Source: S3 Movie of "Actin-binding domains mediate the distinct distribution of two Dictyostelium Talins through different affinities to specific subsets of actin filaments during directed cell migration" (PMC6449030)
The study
Dictyostelium has two talin homologues, talin A and talin B, proteins that link the actin cytoskeleton to the plasma membrane and act in migration and adhesion. The authors ask what determines where each talin sits in migrating cells, using GFP fusions of the whole proteins and of their C-terminal actin-binding regions. In talin B this region consists of an I/LWEQ domain, a short proline-rich region and a villin headpiece domain.

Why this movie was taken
It is one of a set filming different C-terminal fragments. Here starved talin B-null cells express the talin B I/LWEQ domain alone, fused to GFP (GFP-I/LWEQ(talB)), from the constitutive actin 15 promoter. The null background avoids pairing or competition with endogenous talin B. Cells are aggregating in a stream. Single panel, greyscale confocal fluorescence; bright signal is the GFP fusion. The direction of migration is not marked in the frames shown. One frame every 5 s, clock 00:00 to 01:30 (min:s); the scale bar in the first frame is 20 µm.

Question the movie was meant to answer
Where in streaming cells is the talin B I/LWEQ domain found when it is expressed without the rest of the protein, and does its distribution change as the cells move?

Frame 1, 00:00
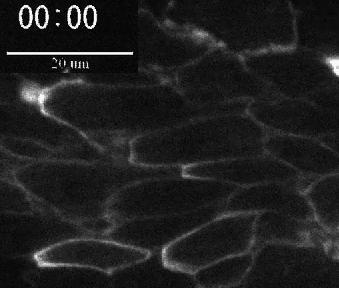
Starved Dictyostelium cells relay cAMP to one another, polarise and follow each other head to tail into streams. Each cell pushes forward with branched actin at its front while myosin II contracts the cortex at its rear and sides, and talins help couple this cortical actin to the membrane. The I/LWEQ domain binds F-actin. Expressed alone in talin B-null cells, without the membrane-binding FERM region or the villin headpiece, it tests whether this domain can by itself choose between the actin networks of front and rear.

The cells are already streaming, elongated along a shared axis and packed side by side. GFP-I/LWEQ(talB) lies mainly at the cortex, with dark cell interiors, so much of the probe is probably bound to cortical actin. It is also polarised: several cells concentrate it at one end, often blunt or tapered, and along the adjoining flanks, and these enriched ends mostly face the same way along the stream. Whether they are fronts or rears has to wait for movement. Cells differ in overall brightness, probably because expression varies, so comparisons are safest within a cell. Where two cells touch, their cortices cannot be separated. The diffuse bright patch abutting one enriched tip could be a protrusion or part of a neighbour.

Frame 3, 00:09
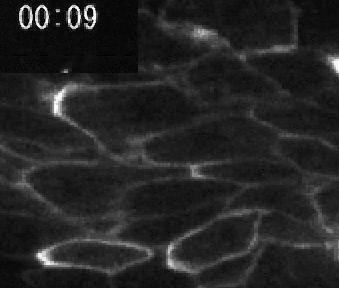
The cells are drawing their rears forward, and the movement shows that the ends enriched in GFP-I/LWEQ(talB) are those rears. In several neighbours the enriched edge advances toward its own cell body, all in the same direction along the stream. In the large cell it moves about 2.4 µm in 9 s, roughly 15 µm/min, while the low-lying spindle-shaped cell barely shifts. The domain stays at the rear and adjoining flanks as they move, so it probably keeps binding cortical actin there, where myosin II is known to contract.

In the large cell, the labelled band lengthens down the retracting edge, perhaps because the cortex gathers there or more probe binds it. Its apparent brightening is mostly not the cell's own: the whole field brightens by about a quarter within the first 5 s, so only a small excess is left for the cortex. The diffuse patch beyond the edge fades. Since it lies behind the cell, it is unlikely to be this cell's leading protrusion; it may be trailing tail material being drawn in, or a follower's front.

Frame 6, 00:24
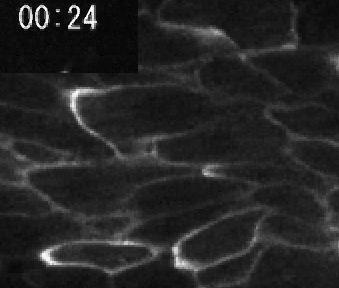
The cells keep hauling in their rears, and GFP-I/LWEQ(talB) stays with those rears throughout. The large cell's rear advances steadily by roughly a tenth of the cell's length, and the narrow cell beside it pulls its short, blunt end forward into a tighter wedge. The spindle-shaped cell still lags, so neighbours do not retract in step.

In the large cell, the domain no longer intensifies at the back edge as it did earlier. It instead extends along both adjoining flanks: the upper corner sharpens to nearly a right angle with label running forward along its flank, while the lower, slanted edge bows outward and gains label. The probe is therefore probably exchanging on, or carried with, a contractile cortex that is being remodelled. The diffuse patch behind it has largely gone without becoming a bright protrusion, which favours tail material drawn in or out of focus, and the dim cell behind stays close as the rear withdraws.

Rear preference is not exclusive: the two brightest cells at the stream's edge also carry the domain around their sides and toward the front, perhaps because higher expression fills weaker cortical sites.

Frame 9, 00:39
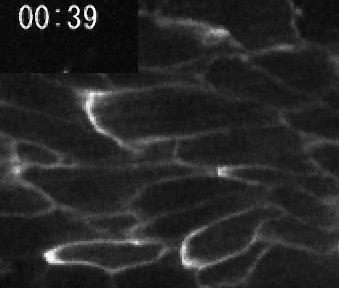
The cells move front and rear out of step, and GFP-I/LWEQ(talB) stays with the rear in either phase. The bright oval cell draws its rear in by about 1 µm while its upper front corner pushes out a thin lobe roughly twice as far; its old, steeper lower front edge stays put and becomes a notch against its neighbours. The new lobe is weakly labelled, whereas the rear domain spreads from one corner into a band around the back. The spindle-shaped cell also advances its front more than twice as far as its rear, and the advancing edge carries less domain than the compact rear tip. Both cells support weak retention at new front actin.

The large cell and the narrow cell still retract steadily, about three times as far as the spindle's rear. The narrow cell's cup closes into a small, dense cap, probably as its cortex compacts. The dim cell just below the large one pulls its blunt rear forward at least as fast, although that rear is only modestly brighter than the cell's own flank, so a large accumulation is not needed for fast retraction.

At a rear junction behind the large cell, a bright focus forms within about 5 s and persists without retracting; several cortices meet there, so its owner is uncertain.

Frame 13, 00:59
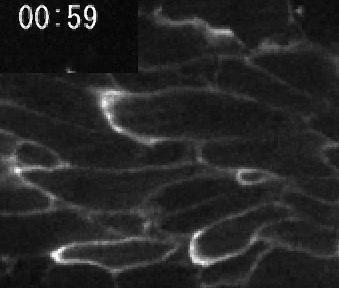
The cells keep pulling their rears forward, and GFP-I/LWEQ(talB) moves with them, but its packing there is changeable. The narrow cell's dense cap opens within about 10 s into a cup and then a small closed outline, while its rear keeps advancing about as far as the large cell's. The peak dims but the tail's total signal falls only slightly, so the probe has mostly spread around the outline instead of leaving the cortex. The outline now closes in front as well, where neighbours meet ahead of it, so this may be the tapering tail cut across by the focal plane as the rest of the cell leaves it.

The large cell retracts steadily. Its slanted rear rounds into a cup, with the domain reaching the lower corner and broadening at the upper one, probably as the cortex gathers there.

The dim cell below it withdraws its rear about a third further with a much smaller accumulation, strengthening the case that heavy accumulation is not needed for fast retraction. The spindle now moves front and rear more nearly in step, while the oval cell's weakly labelled front lobe keeps advancing at least as far as its strongly labelled rear. The bright junction behind the large cell stays put and brightens, so it is not part of that cell's rear.

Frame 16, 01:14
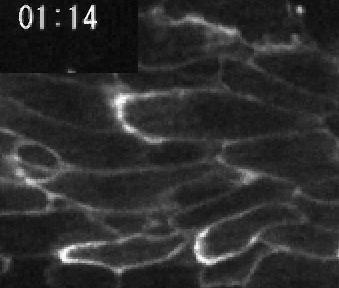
The cells keep drawing their rears forward with GFP-I/LWEQ(talB) attached, while new front carries little of it. The oval cell's front lobe extends further, mostly in the first 5 s, and fills out into a rounded front, while its rear follows by about 1 µm. The domain stays dense around the back and weak at the new front, again suggesting poor retention on newly built front actin. The field as a whole brightens in this interval, so only contrasts within a cell can be trusted.

The large cell's rear rounds into a blunter, continuous cup, and the dim cell below still retracts further with only modest rear enrichment. The narrow cell's tail outline shrinks and fills into a wedge while its rear barely advances. Relative to the field, its total signal falls by about two fifths and its peak also drops, so this is not fresh accumulation; the tail is probably being squeezed thin or slipping out of the plane as its neighbours close over it.

Behind the large cell, the bright junction is no longer stationary: it slides forward and spreads along an oblique contact. A rounded edge bulges into the space the cell ahead vacates, probably a follower's front; contact keeps the signal's owner uncertain.

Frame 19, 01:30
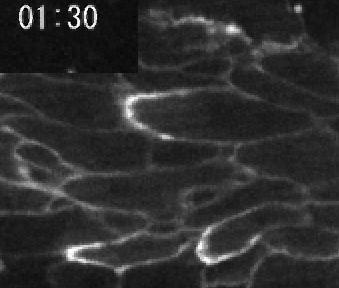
The cells finish the sequence still hauling their rears forward, and GFP-I/LWEQ(talB) travels with those rears. The large cell's blunt cup tapers, with the domain extending along its upper flank; the spindle's label likewise spreads from its compact tip along its upper flank. A bright patch on the large cell's lower flank moves forward about as far as the rear edge, so labelled cortex is probably being carried with the retracting cell, or the probe is rebinding as it moves.

The spindle's rear, once the laggard, now roughly keeps pace with the large cell's, while the oval cell's rear nearly stalls yet stays strongly labelled. The dim cell below the large one withdraws further still, so the amount of label again does not track speed. The narrow cell's wedge fades to about a fifth of the signal it had at 00:59, while neighbouring cortices meet where it lay. The tail has probably withdrawn from, or been squeezed out of, the focal plane, so this loss cannot be read as the cortex unpacking.

Behind the large cell, the rounded edge sharpens into a wedge pushing forward between neighbours. It stays weakly labelled, which supports a follower's front with little retained domain. Over 90 s, this domain mostly favours rear cortex without the rest of talin B.

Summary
Starved Dictyostelium cells migrate in streams by pushing out actin-rich fronts and, as known from other work, contracting their rears with myosin II. Here GFP-I/LWEQ(talB), a talin B actin-binding domain expressed without the rest of the protein, marks the cortex. At 00:00 several cells carry more of it at one end. By 00:09 movement identifies those ends as rears.

The rears then advance throughout, but unevenly. The large cell's rear moves about 14 µm in 90 s, while those of the spindle-shaped and oval cells move roughly 5 and 6 µm. Fronts and rears also advance out of step: by 00:39 the spindle-shaped cell's front is outrunning its rear, and the oval cell is pushing out a thin front lobe that extends further by 01:14. Weaker labelling at these advancing fronts suggests that new front actin retains little of the domain.

The large cell's label spreads from a corner into a rounded cup by 01:14, then along its upper flank by 01:30. The narrow cell's tail signal compacts into a cap by 00:39, opens into a closed outline by 00:59, then shrinks and fades, probably as the tail leaves the focal plane.

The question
The movie answers this clearly for the strongly polarised cells and partly for the stream as a whole. The isolated I/LWEQ domain lies mainly at the cortex and is enriched at the rear and adjoining flanks. 00:00 shows the asymmetry, 00:09 and 00:24 identify the rears, and 00:39 and 01:14 show weaker signal at advancing fronts. The preference persists to 01:30, although the spread of the rear label changes. It is not exclusive: bright cells are labelled all round, and some retracting rears are dim. Shared contacts, differing expression and the lack of a membrane or actin reference limit the answer. In the study's companion movies, full-length talin B and the I/LWEQ fragment that keeps the proline-rich region and villin headpiece brighten at advancing edges instead. So this domain alone does not account for the whole protein's front position; the missing C-terminal parts probably redirect it.

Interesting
1. The dim cell below the large one draws its rear forward about 16 µm, farther than the brightly labelled oval cell, so strong accumulation seems unnecessary for fast retraction. I am fairly sure of the mismatch in amount, less of its meaning, because expression differs and the dim rear is still modestly enriched over its own flank. Imaging with a membrane reference and labelled myosin II would test whether normalised enrichment tracks contraction.

2. A bright focus persists where the spindle-shaped cell's lower edge meets a neighbouring contact. It moves under 2 µm while the rear moves about 5 µm. It may be a mechanically loaded adhesion site, or simply overlapping cortices; confidence is low to moderate. Mosaic streams with few labelled cells and an adhesion marker would separate these.

3. The domain may choose the rear by sensing stretched actin filaments. Myosin II motor-domain probes in Dictyostelium favour stretched actin along the sides and rear, including in streaming cells (PMC3192770), much like the pattern here, and the companion talin A C-terminal fragment also sits at rears. Confidence is low, because dense rear actin alone could give the same picture. Imaging this domain beside a general F-actin marker, while pulling passively on cells with and without myosin II, would test it.

